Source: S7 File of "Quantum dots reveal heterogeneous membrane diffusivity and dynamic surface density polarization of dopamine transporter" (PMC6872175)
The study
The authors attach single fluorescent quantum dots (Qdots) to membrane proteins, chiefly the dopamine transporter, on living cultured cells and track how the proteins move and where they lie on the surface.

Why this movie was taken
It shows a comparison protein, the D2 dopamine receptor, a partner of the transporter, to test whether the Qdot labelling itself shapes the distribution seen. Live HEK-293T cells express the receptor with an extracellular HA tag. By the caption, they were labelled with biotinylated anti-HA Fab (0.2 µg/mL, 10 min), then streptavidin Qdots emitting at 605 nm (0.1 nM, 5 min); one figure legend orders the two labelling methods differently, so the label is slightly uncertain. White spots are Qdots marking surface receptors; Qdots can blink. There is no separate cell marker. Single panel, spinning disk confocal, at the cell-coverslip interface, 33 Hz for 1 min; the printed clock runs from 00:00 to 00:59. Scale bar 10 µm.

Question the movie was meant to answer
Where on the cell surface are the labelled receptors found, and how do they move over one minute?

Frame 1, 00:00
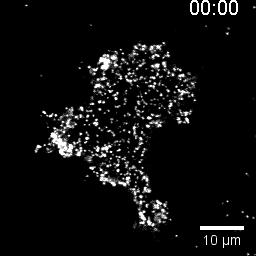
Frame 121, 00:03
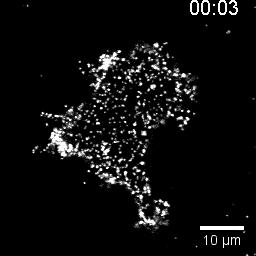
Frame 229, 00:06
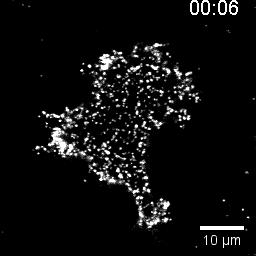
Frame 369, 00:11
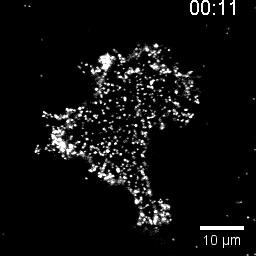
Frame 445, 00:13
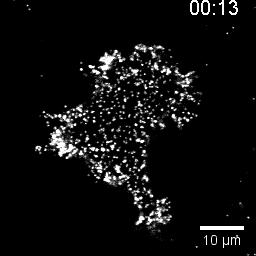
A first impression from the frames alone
About a hundred fixed receptor sites persist among fast neighbours and cluster in the neck. Frames: most interior spots rearrange within half a second, yet about a hundred sites outside the dense patches hold a spot for more than half of the minute (count from my notes). In the neck about half of spots sit on such sites, against roughly a fifth in the interior. Sites are far sparser on bare glass and rarely go dark, although off-cell Qdots blink often. Inference: many sites may hold several Qdots or be refilled by passing receptors, and the narrow neck may be richer in adhesions, cortical tethers or arrested endocytic pits. Qdots wedged between cell and glass remain possible.

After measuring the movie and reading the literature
Parked dopamine receptors persist among fast-moving neighbours
Under two of two cells filmed, most labelled dopamine D2 receptors keep moving, but a fifth to a third of the spots at any moment sit at fixed points that stay occupied for most of a minute; what holds them there is not known.

The control that would decide the cause, the same Qdots on untagged cells, was not shown, so only the pattern is established here.

Most labelled D2 receptors under this cell move freely, but some spots stay put. I counted 93 small places outside the bright patches that hold a spot for more than half the minute. Scrambling positions second by second leaves none. About 20% of spots lie on them. A spot there is still matched after 12 s in 45% of cases, against 9% for other spots and 7% by chance. They are far denser than on bare glass; even a lenient glass count leaves a 27-fold gap. The second D2 cell, with another label, has 161 places and 35% of spots on them. That is two of two cells.

The neck needs rewording. Its share is right (55%), but mobile spots are also sparser there, and a scan for dense windows neither picks the neck nor reaches significance (p = 0.07). In both cells the share of parked spots climbs as mobile ones thin out, from 9 to 44% and from 20 to 72%. Some of that is arithmetic. The density of places itself rises significantly in the main cell, also without the neck (p = 0.003), but not in the second (p = 0.12).

What holds the spots is open, and the evidence points both ways. Isolated places in the second cell match single Qdots on glass in brightness, and places there drift with the glass, as a wedged probe would. Yet positions jump further across dark gaps than without them (129 against 78 nm, 126 against 62 nm), which hints at exchange or at passers-by. Transporter-expressing cells have almost none in their flat interior (2 in 764 µm²), but hardly any mobile spots either, so this control is weak. Long bright periods partly reflect crowding, and saturation blurs brightness steps.

The paper defines a stationary class, puts it under 5% of tracks and omits it. Fig 4 shows projections that hide it, while the text calls the distribution uniform. The nearest known result is that 20% of dye-labelled D2 receptors are immobile (PMC5913388); Qdot-labelled opioid receptors also have an immobile pool. This is a new case of a known kind. What is left as new is the minute-long map in two cells and an inverse relation with mobile receptors that holds for site density in one of them.

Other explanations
1. Qdot wedged or stuck between cell and glass, with or without receptor (~50% for contributing; overlaps the best explanation). For: isolated S6 sites have near-glass brightness (110 against 102, p = 0.24) and blink, though they are dark less often than glass Qdots (p = 0.002); drift with glass; poly-lysine dishes; Qdots impair receptor diffusion (PMC5595841). Against: 21–27 times fewer on glass; 2 sites in 764 µm² under transporter cells, where Qdots may simply not have arrived.
2. Sites refilled by passing receptors (~20% as main cause). For: spot position jumps more across dark gaps >=0.6 s than over equal ungapped intervals: median 129 against 78 nm in S7, 126 against 62 nm in S6 (p < 1e-13). This goes against one unexchanged, rigidly stuck Qdot at every site. But passers-by detected after a gap, and dimmer spots near gaps, would give the same, and it was not tested on isolated sites or glass. Against: brightness rises with local mobile density (rho 0.23, 0.50), as passers-by would cause; most of the isolated S6 traces show one level.
3. Several Qdots per site, or crosslinking by multivalent streptavidin Qdots (~25% for some S7 sites). For: two-level traces such as (197,141). Against: saturation, unequal Qdots; some glass spots step too.
4. Neck-specific adhesions or pits (~10%). Against: p = 0.07, neck not the densest window. For: p = 0.014, post hoc. No marker.
5. Chance crowding or codec (<1%): null gives 0 sites.

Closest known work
Nearest: PMC5913388 (opened, passages). Single dye-labelled D2 receptors, 20% immobile, unchanged by dopamine. Same receptor and a similar fraction without Qdots; differs in its 100 ms criterion and no map of minute-long sites.
PMC6514008 (opened, passages): Qdot-labelled mu opioid receptors, mobile and immobile at rest; no single state explained clathrin colocalisation.
PMC8401772 (opened, passages): same group, Qdot-D2L in HEK-293T; 86 nm clusters; warns that blinking immobile Qdots mimic clusters; below-threshold tracks omitted; merge and split in 18–20% of tracks.
PMC12921695 (opened, passages): immobile D2S state read as immobilised receptors mixed with Qdots on glass.
PMC5595841 (opened, passages): Qdots slow B cell receptors on several coatings; stuck tracks ≤2%.
PMC6148028, PMC5511353 (not opened; search text only): long-lived clathrin plaques.
Left as new: minute-long site maps in two cells, and the inverse relation to mobile density, significant in one.

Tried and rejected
My first S1 count (0 sites in 1131 µm²) was circular: the mask excluded bright spots. Redone with a mask that cannot, it gives 2 sites in 764 µm², or 3 in 1091. The first S1 glass count had the same fault. Occupancy >0.3 as criterion: null gives ~105. Neck as a special cluster: scan p = 0.07 in S7, 0.22 in S6. Detection bias as cause of the inverse relation: injected spots recovered at 0.91–1.00. Edge enrichment: S7 nearly flat from 0.9 to 5 µm; S6 is higher 0.9–1.8 µm from the edge. Brightness as proof of several Qdots: confounded. Exchange by position jump: positive but confounded. S2 site count: GFP texture.

